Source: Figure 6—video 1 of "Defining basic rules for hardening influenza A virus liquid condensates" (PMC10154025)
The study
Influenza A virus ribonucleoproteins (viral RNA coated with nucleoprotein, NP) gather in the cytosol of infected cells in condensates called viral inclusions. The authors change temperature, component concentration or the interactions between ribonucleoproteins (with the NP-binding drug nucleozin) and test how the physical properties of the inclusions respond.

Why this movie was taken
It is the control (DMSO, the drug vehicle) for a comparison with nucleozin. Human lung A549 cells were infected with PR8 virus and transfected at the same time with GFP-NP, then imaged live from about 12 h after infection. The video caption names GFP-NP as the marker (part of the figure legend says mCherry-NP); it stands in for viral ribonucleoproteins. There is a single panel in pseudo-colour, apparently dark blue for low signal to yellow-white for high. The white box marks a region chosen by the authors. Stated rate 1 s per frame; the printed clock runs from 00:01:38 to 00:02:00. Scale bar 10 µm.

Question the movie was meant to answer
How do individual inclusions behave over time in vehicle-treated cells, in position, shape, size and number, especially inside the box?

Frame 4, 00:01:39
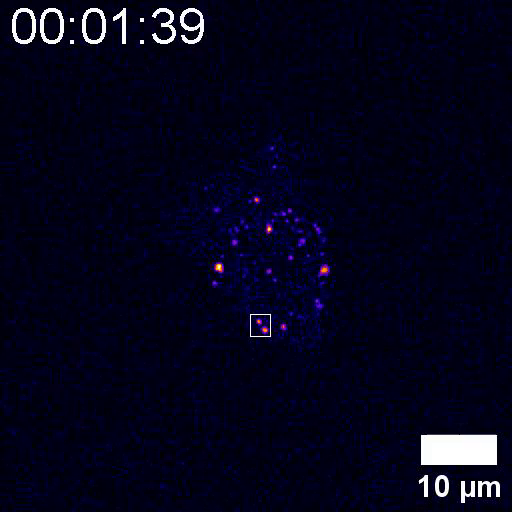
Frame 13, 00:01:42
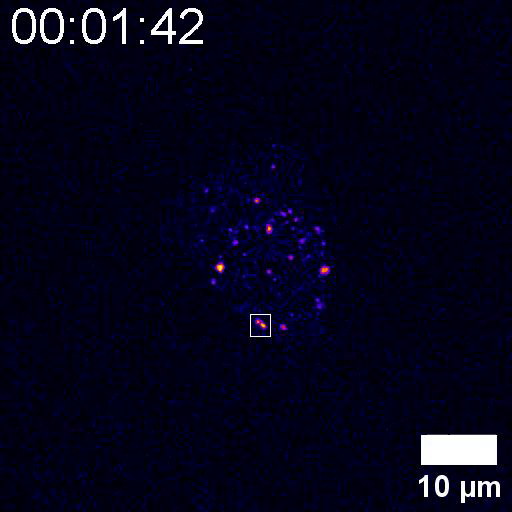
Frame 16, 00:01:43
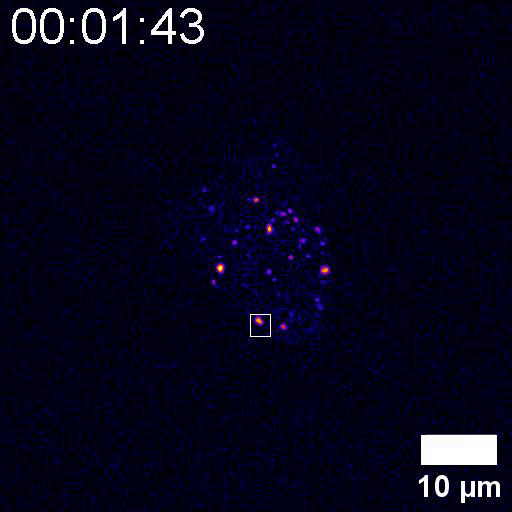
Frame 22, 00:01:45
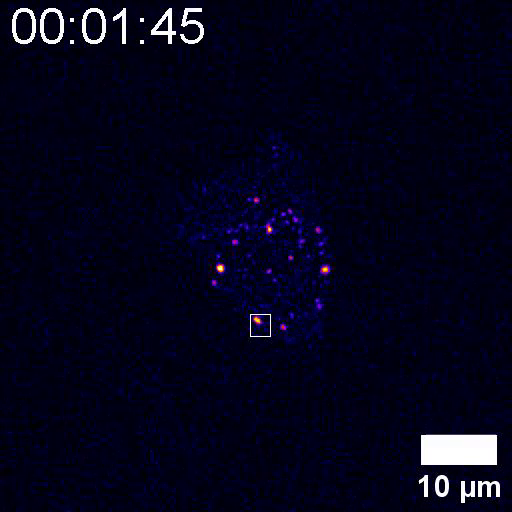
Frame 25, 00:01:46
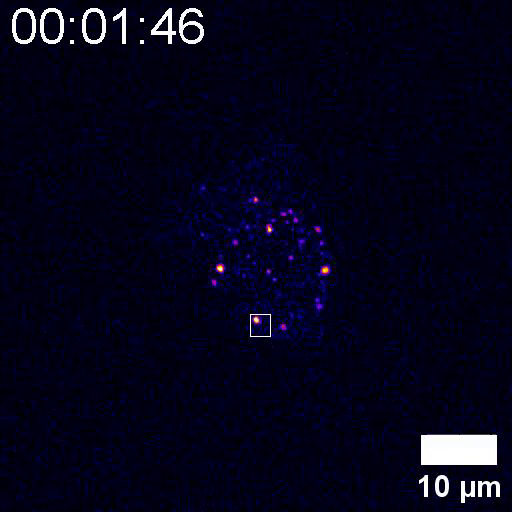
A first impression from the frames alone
The brighter inclusion jumps to the dimmer one, so the pair's centre of signal moves. Seen: the pair stays about 1.3 µm apart until 01:41. The brighter partner then moves about 0.6 µm by 01:42, and by 01:43 a single body lies where the dimmer partner was. The unfused neighbour 3 to 4 µm away hardly moves. Established: coalescence driven by surface tension alone is an internal force and leaves an untethered pair's centre of mass in place. Inference: a motor, a moving Rab11a or ER membrane, or an anchor on the dimmer partner drove the encounter. If so, active transport and not diffusion may limit how often inclusions fuse.

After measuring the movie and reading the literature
One viral droplet travels and merges with another
In one filmed merger in one influenza-infected cell, the brighter of two viral droplets moved about a micrometre in two seconds and fused with its nearly still neighbour; what moved it was not tested here.

The tests that would show what moved the inclusion cannot be run here: this movie has no label for microtubules, ER or Rab11a, no drug on such a pair, and no 3D or sub-second images. The count is one event in one cell. Of two fusions that could be scored, one shifted sharply and one did not.

The event itself is real. The boxed inclusions stayed 1.29-1.36 µm apart for four distinct images. In the next second the brighter one moved 0.47 µm and the dimmer 0.06 µm; a second later one long body lay where the dimmer had been. The intensity centre, steady to about 0.03 µm, moved 0.36 and 0.53 µm, about 1.2 µm in all, under every intensity mapping tried. Other spots hardly drifted, and 0 of 320 of their steps reached 0.48 µm. The first merged image kept the pair's total signal, three times that of the dimmer body, so loss of focus is unlikely.

The cause is inferred. Before contact a moving centre means only that one body travelled. After contact, an untethered pair in viscous surroundings should keep a drag-weighted centre, and that estimate moved about 1.1 µm too. Carriage on a vesicle or membrane is my best guess, about even odds. Against it: the paper's pooled 1-s displacement implies typical steps near 0.5 µm (fig 6F); extra signal between the bodies in the touching image may be a bridge, allowing a capillary pull on a tethered pair; and a nucleozin pair that never rounded also had centre steps up to 0.44 µm, with brightness changes. In a nocodazole movie 0 of 714 steps reached 0.36 µm, but the other inclusions in this untreated cell rarely jump either, so that control does not decide.

The source paper shows this event in Fig 6J and analyses only rounding after touch. The wider idea is in print: nocodazole greatly reduces fusion and fission of influenza inclusions (PMC6456594), Rab11A foci merge into stalled foci, though vRNP movement was only mildly nocodazole-sensitive (PMC6946661), and inclusions slide on ER (PMC10695400).

Verdict: a sound measurement of one known kind of event. That active transport limits fusion is not shown by this movie. The small remaining point is that fusion time from first touch may include some transport.

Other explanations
1. Capillary pull with the dimmer partner tethered (0.25). For: one-sided motion, excess signal between the bodies in image 4. Against: bodies were 1.3 µm apart one image earlier with no signal above the fit between them (image 3), and the merged body went 0.4 µm past the supposed anchor.
2. Random movement into contact (0.2). For: fig 6F step size. Against: this body's three earlier steps were 0.08-0.11 µm, and the three bright others have a 1-s MSD of 0.004 µm². Sudden release from a tether would evade this.
3. Brighter body left focus while the dimmer brightened (0.04). For: flux later rises by about a quarter, so focus or display is not constant. Against: intermediate position caught, first merged flux equals the pair's total and is about three times the dimmer body, long axis lies along the pair.
4. Drift, splice or display artefact (0.01). Against: other spots still, only regular threefold repeats, six mappings agree.

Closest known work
Nearest: PMC6456594 (opened at passages): influenza inclusions fuse after short or long approaches, slide on or with ER, and nocodazole but not latrunculin A greatly reduces fusion and fission. Same inference by direct drug test; differs in not tracking pair centres in the passages read.
PMC6946661 (opened): Rab11A foci merge into or split from already-stalled foci, the same one-moving-one-still pattern; differs in marker, fusions not scored, and nocodazole had only a small effect on vRNP movement.
PMC10695400 (opened): inclusions fuse, divide and slide on ER; Rab11a endosomes hop on and off microtubules; nocodazole lowers MSD.
PMC3120830 (opened): fast intermittent vRNP movement, mean 1.45 µm/s; not droplet fusion.
PMC12262303 (opened): non-viral condensates tethered to ER with rare microtubule runs of about 0.2 µm/s.
PMC5498545 (abstract only): Negri bodies fuse; nucleocapsids move on microtubules.
Left as new: one measured pair-centre shift of about 1.2 µm.

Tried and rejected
Duplication or splicing: regular repeats only. Drift. Intensity mappings. Defocus. Drag weighting instead of mass: shift remains. Nocodazole movie as negative control: no jumps, but not discriminating. First crop missed the box. First spot detector kept four tracks, so thresholds were lowered; its one 0.45 µm step is a dim spot and may be a linking error. Two-body fits diverged after merging and were not used. Search for centre-of-mass analysis of condensate fusion in cells found nothing relevant.

